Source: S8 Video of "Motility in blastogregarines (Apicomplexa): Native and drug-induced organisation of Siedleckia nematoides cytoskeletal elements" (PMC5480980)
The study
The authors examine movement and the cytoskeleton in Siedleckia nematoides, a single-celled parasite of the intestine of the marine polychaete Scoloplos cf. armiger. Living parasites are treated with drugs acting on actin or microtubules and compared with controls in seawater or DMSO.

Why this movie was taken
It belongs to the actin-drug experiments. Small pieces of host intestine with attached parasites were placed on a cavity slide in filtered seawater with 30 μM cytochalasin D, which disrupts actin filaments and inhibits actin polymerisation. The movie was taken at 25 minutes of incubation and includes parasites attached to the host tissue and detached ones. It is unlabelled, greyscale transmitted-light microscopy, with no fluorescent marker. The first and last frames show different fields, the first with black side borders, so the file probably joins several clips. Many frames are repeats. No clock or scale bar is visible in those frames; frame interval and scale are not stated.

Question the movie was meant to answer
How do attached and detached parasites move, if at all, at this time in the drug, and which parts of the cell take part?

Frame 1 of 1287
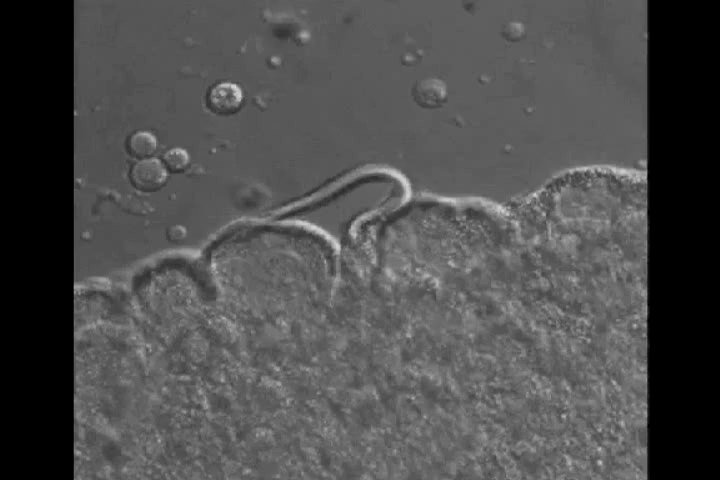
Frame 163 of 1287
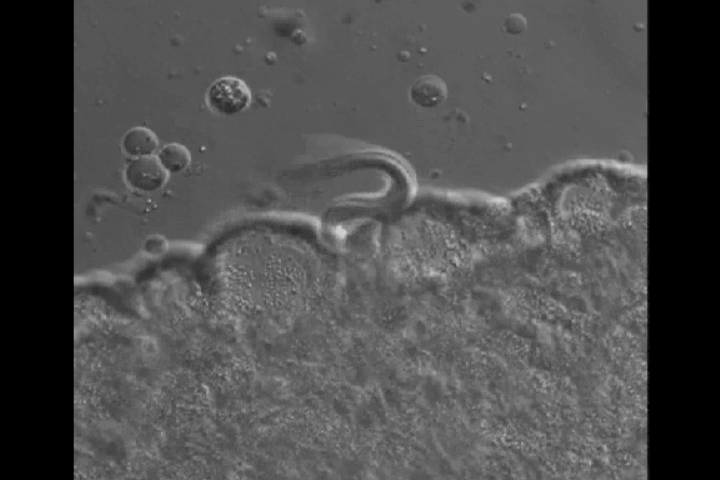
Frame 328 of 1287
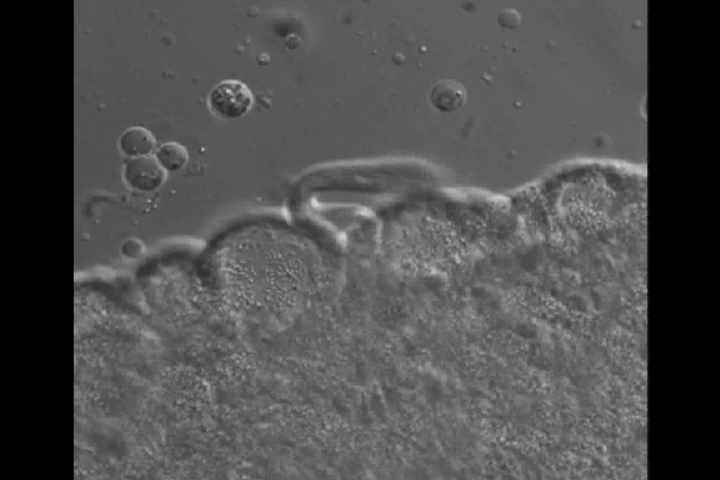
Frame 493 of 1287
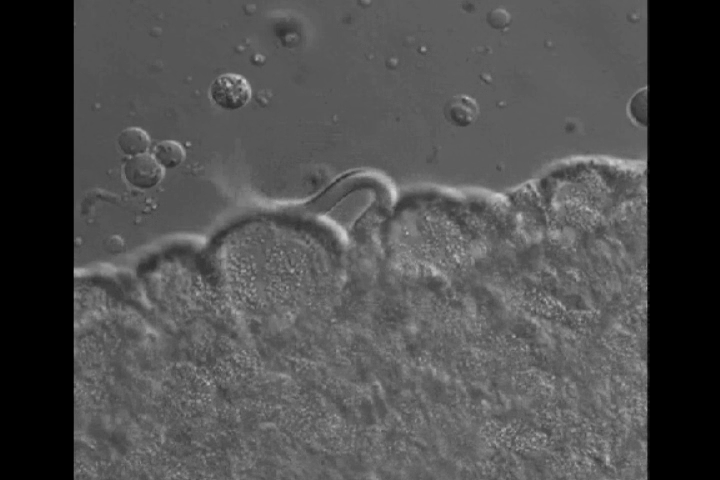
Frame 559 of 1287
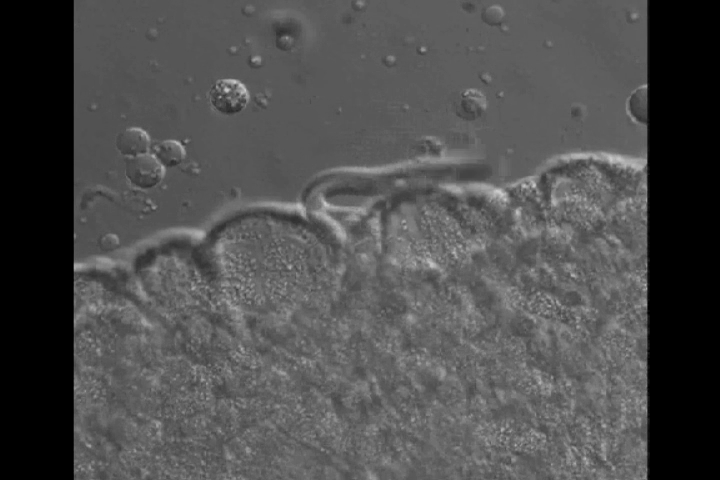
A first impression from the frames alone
The attached beat is clock-like, with nearly equal half-strokes, in the actin drug. Frames about 257 apart show almost the same posture: 1/257/514, 147/404, 184/441, 221/477, 111/367. With the intermediate frames they fit one cycle of roughly 125-130 frames. Landing of the free end on the two lobes is about half a cycle apart. Drifting cells and a cell newly entering the field show that the clip is not looped. Such regularity suggests an intrinsic oscillator rather than irregular twitches. Whether the drug changes its period is unknown, and the real time scale is not given.

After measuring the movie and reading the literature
Attached parasite beats steadily in actin drug
One single-celled gut parasite in a drug against actin swings from side to side with a steady cycle for about four and a half cycles, but one of two cells measured in plain seawater also keeps fairly steady time, so this is probably its ordinary beat.

What would settle this claim could not be run: the same cell before the drug, many attached cells with DMSO controls, the true frame rate, and an actin check in this cell. What follows is one attached cell over about 4.4 cycles.

Siedleckia is anchored by its front end in the host gut and swings its free body. In this clip, 25 minutes into cytochalasin D, the cell throws its free end onto the right host lobe, draws it back, whips it to the left lobe, and repeats. There is no internal cut or loop; the disturbance near frame 100 is refocusing. Real images arrive about every six file frames.

The cadence is real. Image similarity returns at a lag of 126 frames with no landmark chosen, the upright tip recurs every 126 frames on each side, and six burst intervals run from 123 to 133. Other measures are looser: whole-image lags vary by about 7%, the fourth recurrence falls at 477 and not 504, and most templates missed cycles. Equal half-strokes hold for upright tip and roughly for landing, but bursts of movement split near 50 and 75 frames.

Is it special to the drug? There is no sign of that. Of ten cells or regions in six movies, four are clearly periodic: this cell, one of two seawater cells, and an attached and a detached cell in oryzalin. Three are partial (the other seawater cell and the two jasplakinolide movies). Three are weak: two in colchicine and the detached cell in this same file. So steadiness is not universal, and in cytochalasin D it is one clear cell of two. Small movement and drift may explain some weak cases.

The best reading is that the native beat persists. That the cell sets its own time is inferred from differing periods in neighbours in S1 and S4. Whether the lobes reset each stroke, and whether dynamic actin is dispensable, are untested.

The paper already gives mean beat rates, including 0.59 beats per second for this treatment, and discusses microtubule sliding. The passages read do not give timing within a cell. The micrograph figures were not opened. Searches found only descriptions of pendular Selenidium movement. The finding is sound for this cell but ordinary: a measurement of a known behaviour, with no evidence of a drug effect.

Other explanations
1. Contact with the two lobes resets or triggers each stroke: untested and not excluded in this cell (0.2 as a contributor). The weak periodicity of the detached cell in the same file would fit it; the regular detached S4 cell and S1 right, which are not confined between lobes, speak against it as a general need.
2. The drug makes the beat more regular or changes its period: not testable from one cell (0.05).
3. Looped or spliced clip: excluded; background cells drift, a cell enters at right, postures differ in detail, no cut before 562.
4. Uniform retiming: not excluded; it would change seconds, not regularity.
5. Chance resemblance: very unlikely for six intervals of 123-133. The same measure finds strong series in S4 and weak ones in S5 and S8 detached, though weak peaks in S5 may reflect small movement and in S8 detached drift of the cell, not true irregularity.

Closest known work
Nearest, opened: PMC5480980 (the source): same species, drug and movie, mean beat rates across cells. Left as new: only the interval-by-interval timing of 1 cell. PMC5669490 (opened at motility passages): Selenidium archigregarines with pendulum-like, bending and twisting movement; no drug and no cycle timing in the passages read. PMC3849649 (not opened): eugregarine gliding, a different motion. PMC8560089 (not opened): C. elegans undulation as a relaxation oscillator, an analogy only.

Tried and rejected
Foreground-centroid and fixed-window occupancy signals failed through refocusing and tissue overlap. Template matching in S8 mostly missed cycles. Segmentation of the detached S8 cell failed after about frame 1150; before that its extent repeated weakly near 75 frames (correlation 0.29). A comparison of seconds between S8 and S1 was dropped: the S8 frame rate is unknown, and in S1 right the similarity at 213 frames (0.24) is much stronger than at 105 (0.03), so its full cycle could be either about 106 or about 213 frames. It is also unclear whether a Table 3 'beat' is a full cycle or a half-stroke.

